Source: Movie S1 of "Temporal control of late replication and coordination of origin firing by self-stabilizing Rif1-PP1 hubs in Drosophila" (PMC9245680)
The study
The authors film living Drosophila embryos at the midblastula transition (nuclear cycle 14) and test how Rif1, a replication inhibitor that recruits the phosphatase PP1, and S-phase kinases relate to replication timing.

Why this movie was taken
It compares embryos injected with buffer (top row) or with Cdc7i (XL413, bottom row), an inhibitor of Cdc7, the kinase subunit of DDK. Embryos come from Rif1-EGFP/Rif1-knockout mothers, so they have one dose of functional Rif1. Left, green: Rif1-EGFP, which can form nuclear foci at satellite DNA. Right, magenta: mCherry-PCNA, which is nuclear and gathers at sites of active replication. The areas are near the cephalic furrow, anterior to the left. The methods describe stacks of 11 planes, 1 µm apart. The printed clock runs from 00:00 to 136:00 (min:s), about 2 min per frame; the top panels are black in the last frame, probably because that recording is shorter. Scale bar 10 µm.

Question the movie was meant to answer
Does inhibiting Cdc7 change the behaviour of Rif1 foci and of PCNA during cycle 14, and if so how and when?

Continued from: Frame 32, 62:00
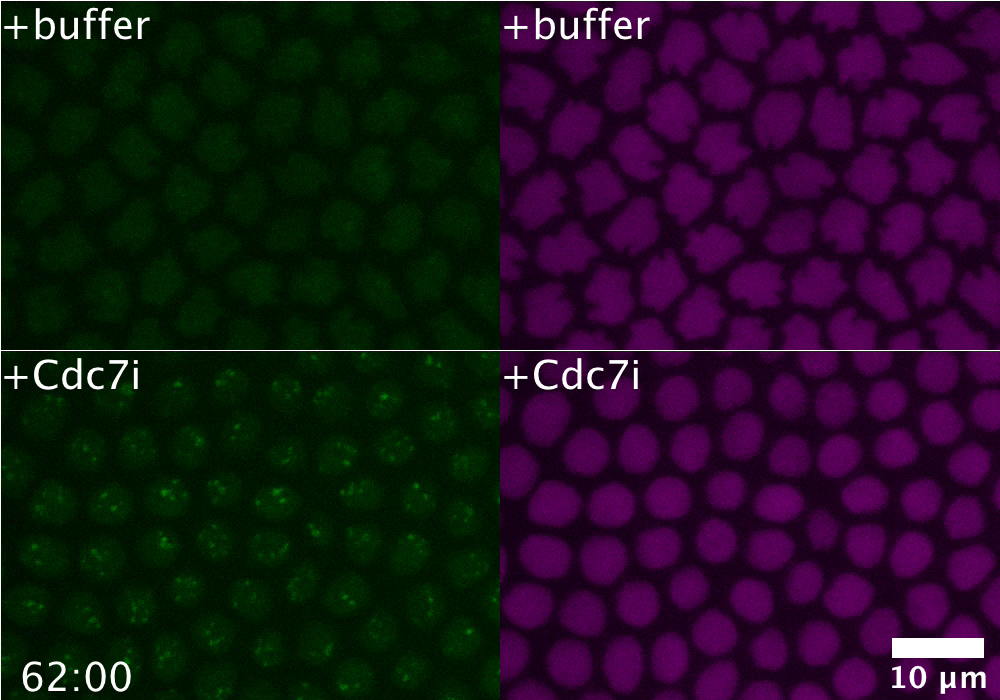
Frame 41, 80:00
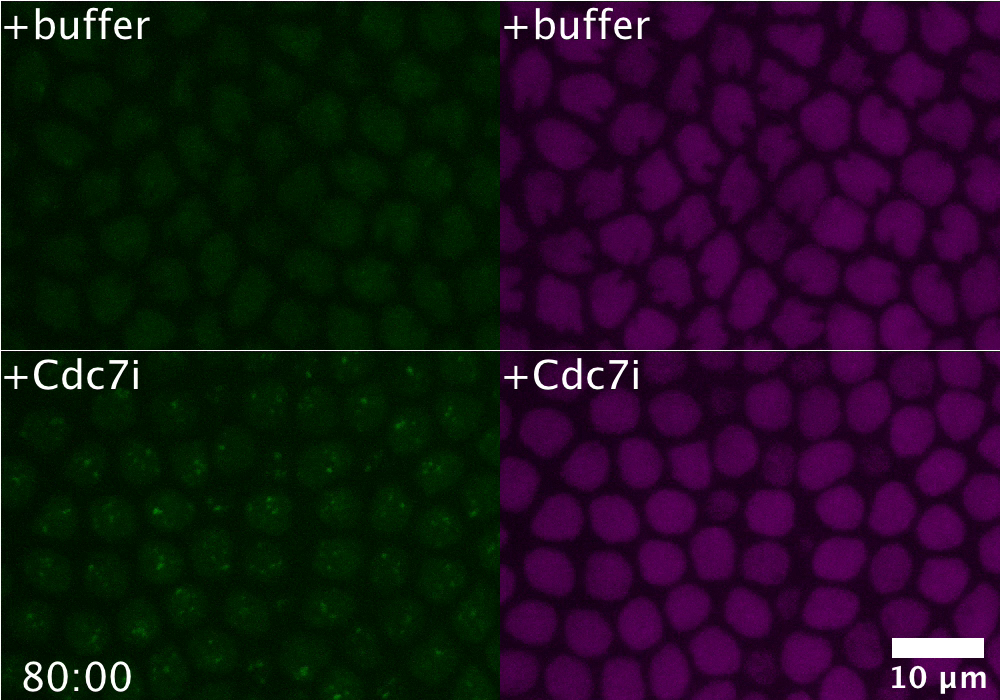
Nuclei that still hold Rif1 are leaving the surface layer of the inhibited embryo. The nucleus already dimming at 62:00 has almost vanished, and several more shrink and lose PCNA signal, some keeping tight clusters of Rif1 foci as they fade. They are probably sinking. Most lie in a band midway between the anterior and posterior edges, near where the head-trunk boundary is expected, so early tissue folding or crowding could be displacing them. In other work, damaged nuclei drop from the syncytial surface (PMC3566930), but damage is not reported here and most cells should be enclosed by now. The remaining nuclei widen again to about 4.9 µm, as controls did after 52:00, so the narrowing was not a lasting elongation. Their Rif1 foci are dimmer but persist, without PCNA foci, so their satellites probably remain unreplicated.

Control nuclei stay free of Rif1 foci, with even PCNA. Their many small lobes resolve into smoother outlines, often with one deep cleft, as microtubule pressure on the envelope probably redistributes. Inhibited nuclei have not become lobed at all, 36 minutes after controls began, which is more than the ten-minute lag in narrowing predicts; the inhibitor or focal depth could be responsible. Some control nuclei dim, perhaps as early gastrulation movements shift nuclear depth. Neither embryo visibly enters mitosis.

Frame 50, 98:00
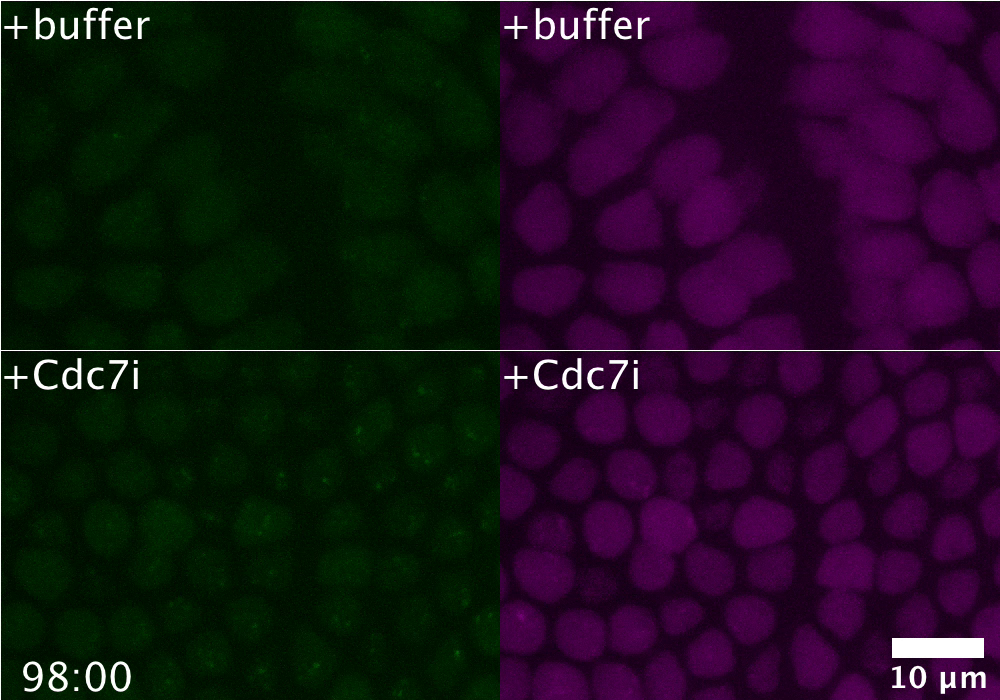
The control embryo has entered gastrulation and is folding its cephalic furrow. A strip of nuclei dims and sinks from about 84:00, starting at one end of the field, and by 92:00 a nucleus-free cleft crosses it. Flanking nuclei stretch, tilt and overlap as their cells bend toward the fold. This supports the earlier guess that dimming control nuclei were being moved in depth. In other work, Even-skipped and Buttonhead specify initiator cells that shorten and pull the epithelium inward.

The inhibited embryo forms no furrow, but its Rif1 hold is weakening. Foci remain obvious to about 88:00, then fade; by 98:00 many anterior nuclei retain only haze while posterior ones keep foci. Loss of foci over persisting haze argues for release rather than bleaching alone, perhaps through residual DDK or another S-phase kinase. A few nuclei show tiny PCNA spots, possibly late satellite replication. So the hold now looks like a long delay rather than permanent. Nuclear sizes become uneven, with small, dim nuclei among larger ones, so some still lie deeper.

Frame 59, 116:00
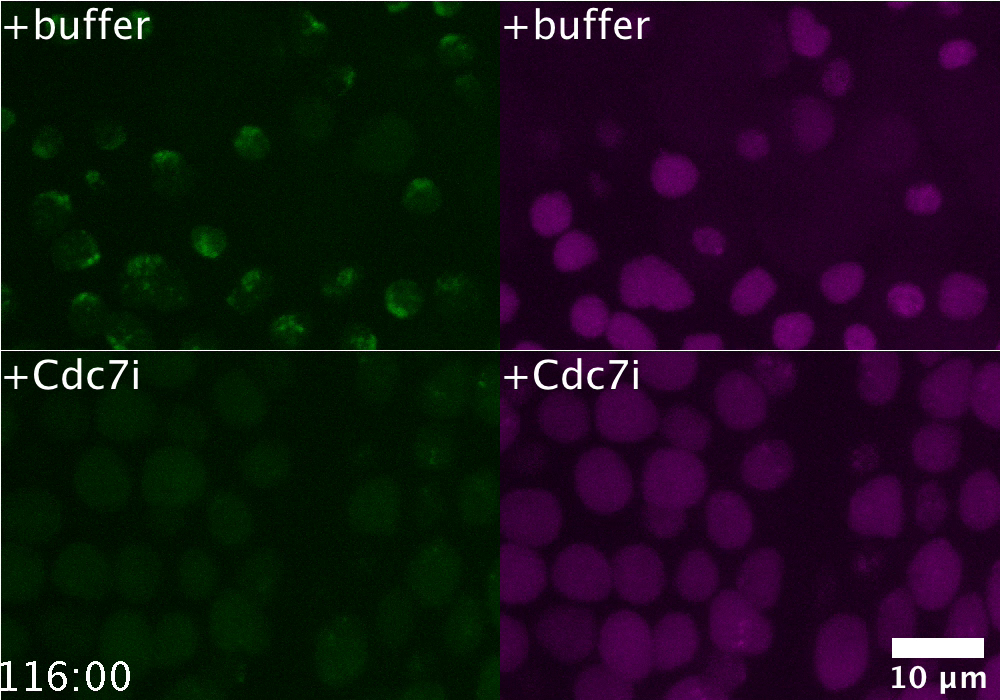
Control cells are finishing cycle 14 and beginning cycle 15. From about 104:00 interphase nuclei disappear locally while PCNA haze spreads through the cytoplasm, as when the envelope opens in mitosis. Small nuclei, some paired, emerge from 108:00; they carry strong Rif1 first, fill with PCNA within about two minutes, and dominate by 116:00. In other work, Cdc25/String triggers these regional mitoses. Rif1 caps one side of each new nucleus, as in earlier work where it loads in late anaphase on leading pericentric satellites before PCNA is imported (PMC5963817). Satellites therefore reload Rif1 after division.

Inhibited nuclei stay in interphase and release most of their Rif1, anterior first, leaving foci in only a few, mostly posterior, nuclei. PCNA foci spread through anterior nuclei from 100:00, peak at 102–106:00, and appear where nuclei lost their Rif1 foci a few minutes before; small, deep nuclei show them too. From 102:00 the two hardly ever coincide, which fits delayed satellite replication once Rif1 has gone. A nucleus-free gap, probably the cephalic furrow, opens by 110–112:00, roughly 20 minutes after the control's. Development is thus slower, but half the nuclei lose their foci about 65 minutes after controls did, far more than that delay explains.

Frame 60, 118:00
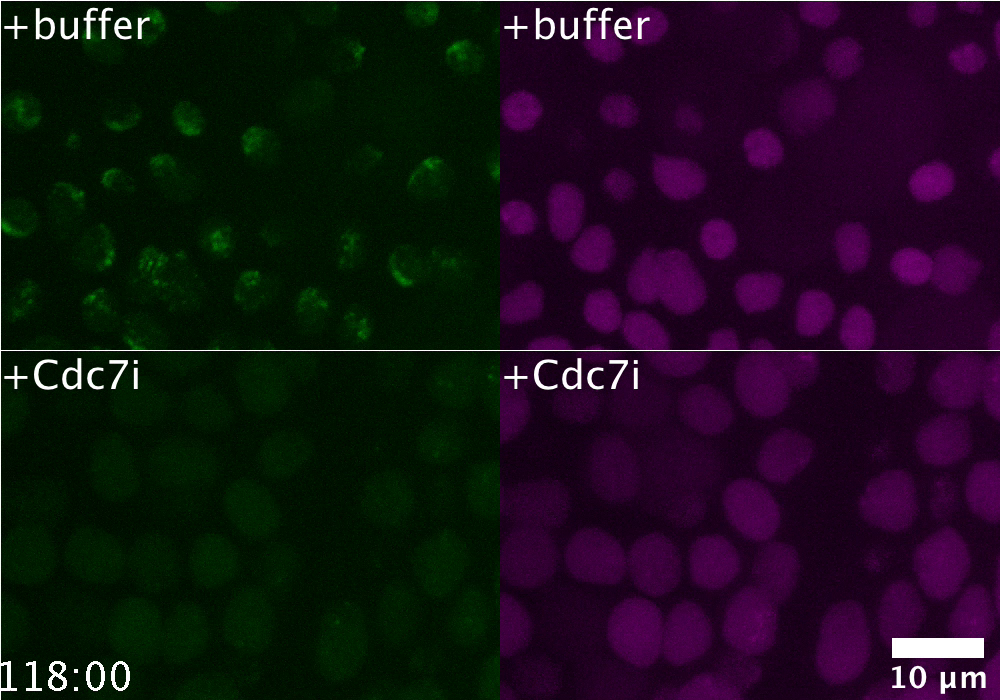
Several anterior nuclei in the inhibited embryo may be starting mitosis 14. Within two minutes, a cluster of large nuclei loses much of its PCNA, and in at least two of them the sharp border gives way to haze wider than the nucleus, while adjacent nuclei stay crisp. That fits an opening envelope letting PCNA into the rounded cell. Sinking could also dim them, so daughter nuclei are needed to confirm division. These nuclei had already lost their Rif1 foci, consistent with satellites replicating before division despite Cdc7 inhibition. Elsewhere PCNA foci fade further, and only a few, mostly posterior, nuclei keep weak Rif1 foci.

Control cells continue into cycle 15. More small, PCNA-rich nuclei occupy the anterior side, with Rif1 as a cap or cluster of foci at one side, supporting reloading on satellites grouped by anaphase. One conspicuously large, two-lobed outline carries many Rif1 foci; it formed when two separate new nuclei came together around 114:00, so it is probably two nuclei overlapping in depth, although fusion cannot be excluded, and not a failed division.

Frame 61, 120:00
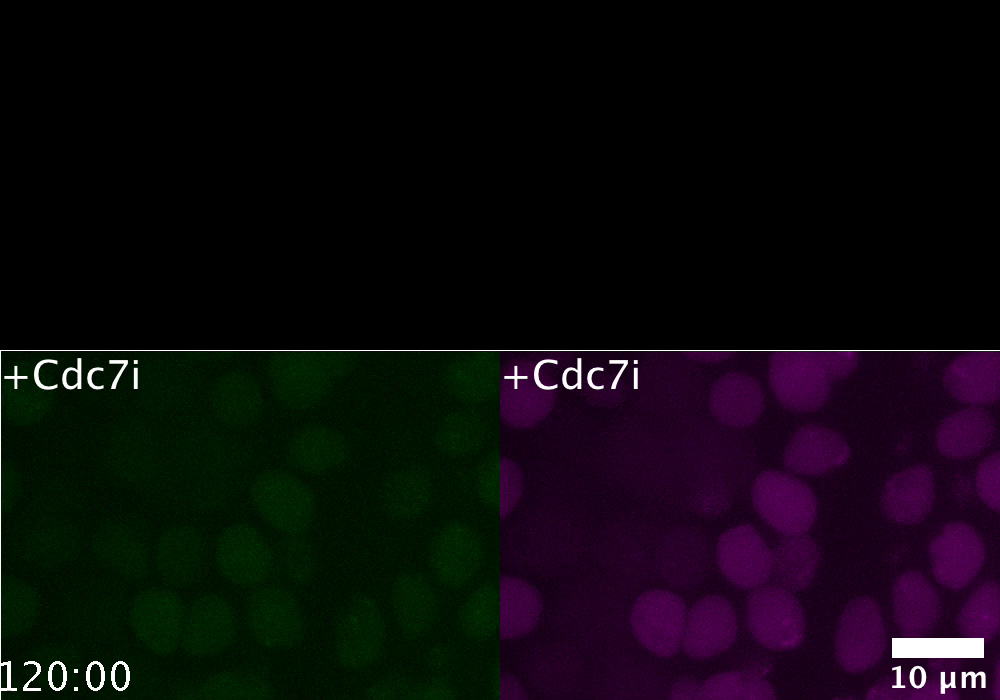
More anterior cells of the inhibited embryo seem to be entering mitosis 14. At least three nuclei next to the cluster that dimmed by 118:00 lose most of their PCNA within two minutes, leaving broad haze, while the nucleus beside them stays bright and crisp. One of them keeps a recognisable Rif1 signal although its PCNA has dropped. Sinking should dim both proteins, so this favours PCNA leaking through an opening envelope. Neighbours following one another fit a mitotic domain, probably triggered by String, but no daughter nuclei are visible yet.

These cells had already lost their Rif1 foci, so Cdc7 inhibition has probably delayed satellite replication without preventing progression toward division. Elsewhere one or two nuclei keep a PCNA spot at their edge, perhaps the last satellite replication, and posterior Rif1 foci are now very rare. Anterior nuclei shift posteriorly by about 3 µm, slightly more than those beyond the gap, as furrowing or mitotic rounding could cause. The control recording has ended, so direct comparison stops here.

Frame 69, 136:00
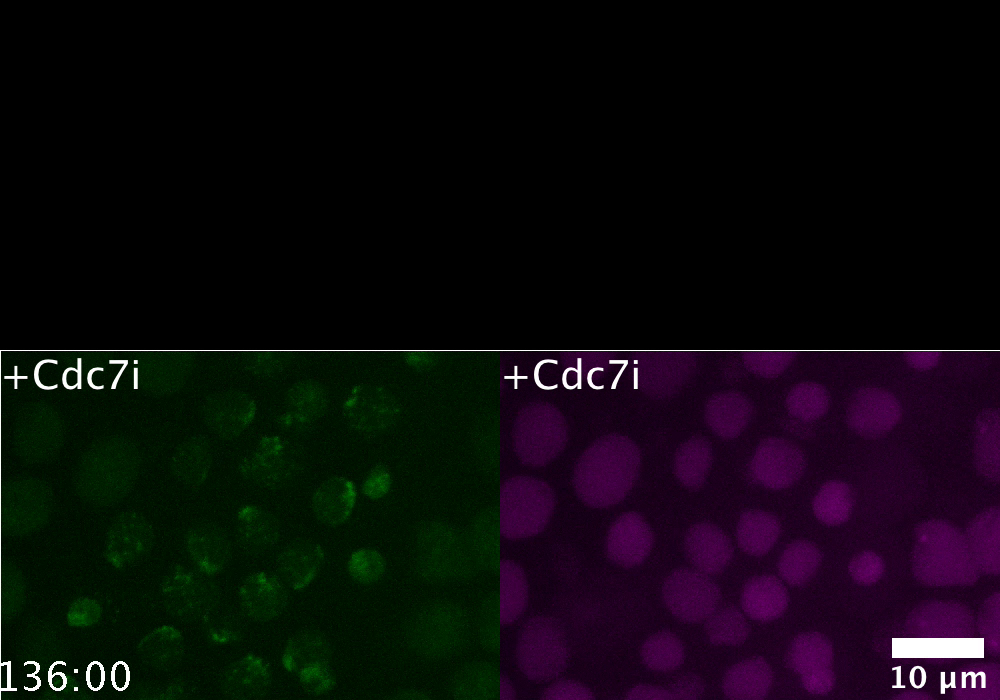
Anterior cells of the inhibited embryo complete mitosis 14, confirming that the earlier PCNA loss was division rather than sinking. The first small nucleus with Rif1 appears in the hazy area at 124:00 and several more by 126:00, when most still hold little PCNA. Rif1 therefore rebinds chromatin before the re-forming nuclei have imported much clamp, as in the control and in earlier work (PMC5963817). PCNA then fills them, and cells just posterior open their nuclei and produce daughters by 128–136:00. Large undivided nuclei without Rif1 foci remain on both sides, as expected of a mitotic domain driven by local String.

Rif1 first caps one side of each daughter, then resolves into many foci as the nucleus grows, so reloading does not need full Cdc7 activity. PCNA stays even, so cycle 15 replication cannot be judged.

Daughters appear about 16 minutes after the control's, close to the furrow delay, although Rif1 release lagged by about 65. Division probably follows the developmental schedule, leaving little time after satellite release. Whether replication was complete is not shown; one undivided posterior nucleus still has a PCNA spot.

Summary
In cycle 14, Rif1 marks satellite DNA and probably uses PP1 to keep its MCM helicases inactive until DDK helps remove it. Both embryos begin in interphase and gather Rif1 into foci within minutes, more of them with Cdc7 inhibited from 02:00. Control nuclei keep six or seven clear foci to 08:00, then lose them steadily; inhibited nuclei hold about eleven before declining much more slowly. Control PCNA patches peak around 14:00–16:00. Half the control nuclei have no Rif1 focus by 36:00, and the final clear focus is gone by 58:00. In one nucleus a PCNA spot emerges at its Rif1 focus as that focus disappears. Inhibited nuclei form their first PCNA spots about seven minutes late and hold Rif1 clusters to about 88:00. They then release them, anterior first, as PCNA foci spread around 100:00–108:00 through nuclei that have just lost Rif1. The cephalic furrow forms by 92:00 in the control and probably by 110:00–112:00 with the inhibitor. Daughter nuclei emerge from 108:00 and 124:00 respectively, with Rif1 reloaded in one-sided caps before PCNA enters.

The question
Yes: Cdc7 inhibition is followed by more Rif1 foci early (02:00–12:00), their long retention (compare treatments at 48:00) and late release: half the nuclei lose their foci at about 36:00 in the control and 102:00 with the inhibitor, about 65 minutes apart. PCNA's first regional patches lag by only about seven minutes, but the late foci come more than 70 minutes after the control's traceable one. The movie answers clearly that Rif1 release is delayed, not abolished. For late replication it answers well in the inhibited embryo, where PCNA foci follow Rif1 loss and almost never coincide with Rif1, and only partly in the control, where they are faint and brief. Late release could reflect residual DDK or another S-phase kinase. With one embryo per treatment and development some 10–20 minutes slower, age and general drug effects contribute, though they do not explain the full lag.

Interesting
1. Mitosis 14 is delayed by about 16 minutes, close to the furrow delay, although Rif1 release lags by about 65. Division may follow the String schedule with little checkpoint restraint from late satellites. Confidence is moderate. Filming anaphase bridges with labelled histone and satellite probes, with and without Chk1 loss, would test whether cells divide underreplicated.

2. Inhibited nuclei shrink and dim around 62:00–82:00, some still carrying Rif1 clusters. Most lie near where the furrow opens 30 minutes later, and small, deep nuclei there later gain PCNA foci, so displacement by early folding or crowding is as likely as loss through replication stress. Confidence is low. Deeper stacks with a membrane marker and a DNA-damage reporter, and embryos lacking Chk2, would distinguish these.

3. Rif1 foci persist longer posteriorly in both embryos, around 28:00–44:00 in the control and 98:00–118:00 with the inhibitor. Release may follow a spatial gradient, such as the order of mitosis 13 exit or local kinase activity, although drug distribution could contribute in the inhibited embryo. Confidence is moderate for the pattern and low for its cause. Timing each nucleus from mitosis 13 across several embryos, with a Cdk sensor, would test it.

4. Inhibited nuclei never become visibly lobed, although they narrow and widen about ten minutes after controls. Nuclear lobing may depend on developmental progress that the inhibitor disturbs, or lie outside this focal depth. Confidence is low. A lamin or Kugelkern marker imaged through the whole nucleus in several treated embryos would tell.

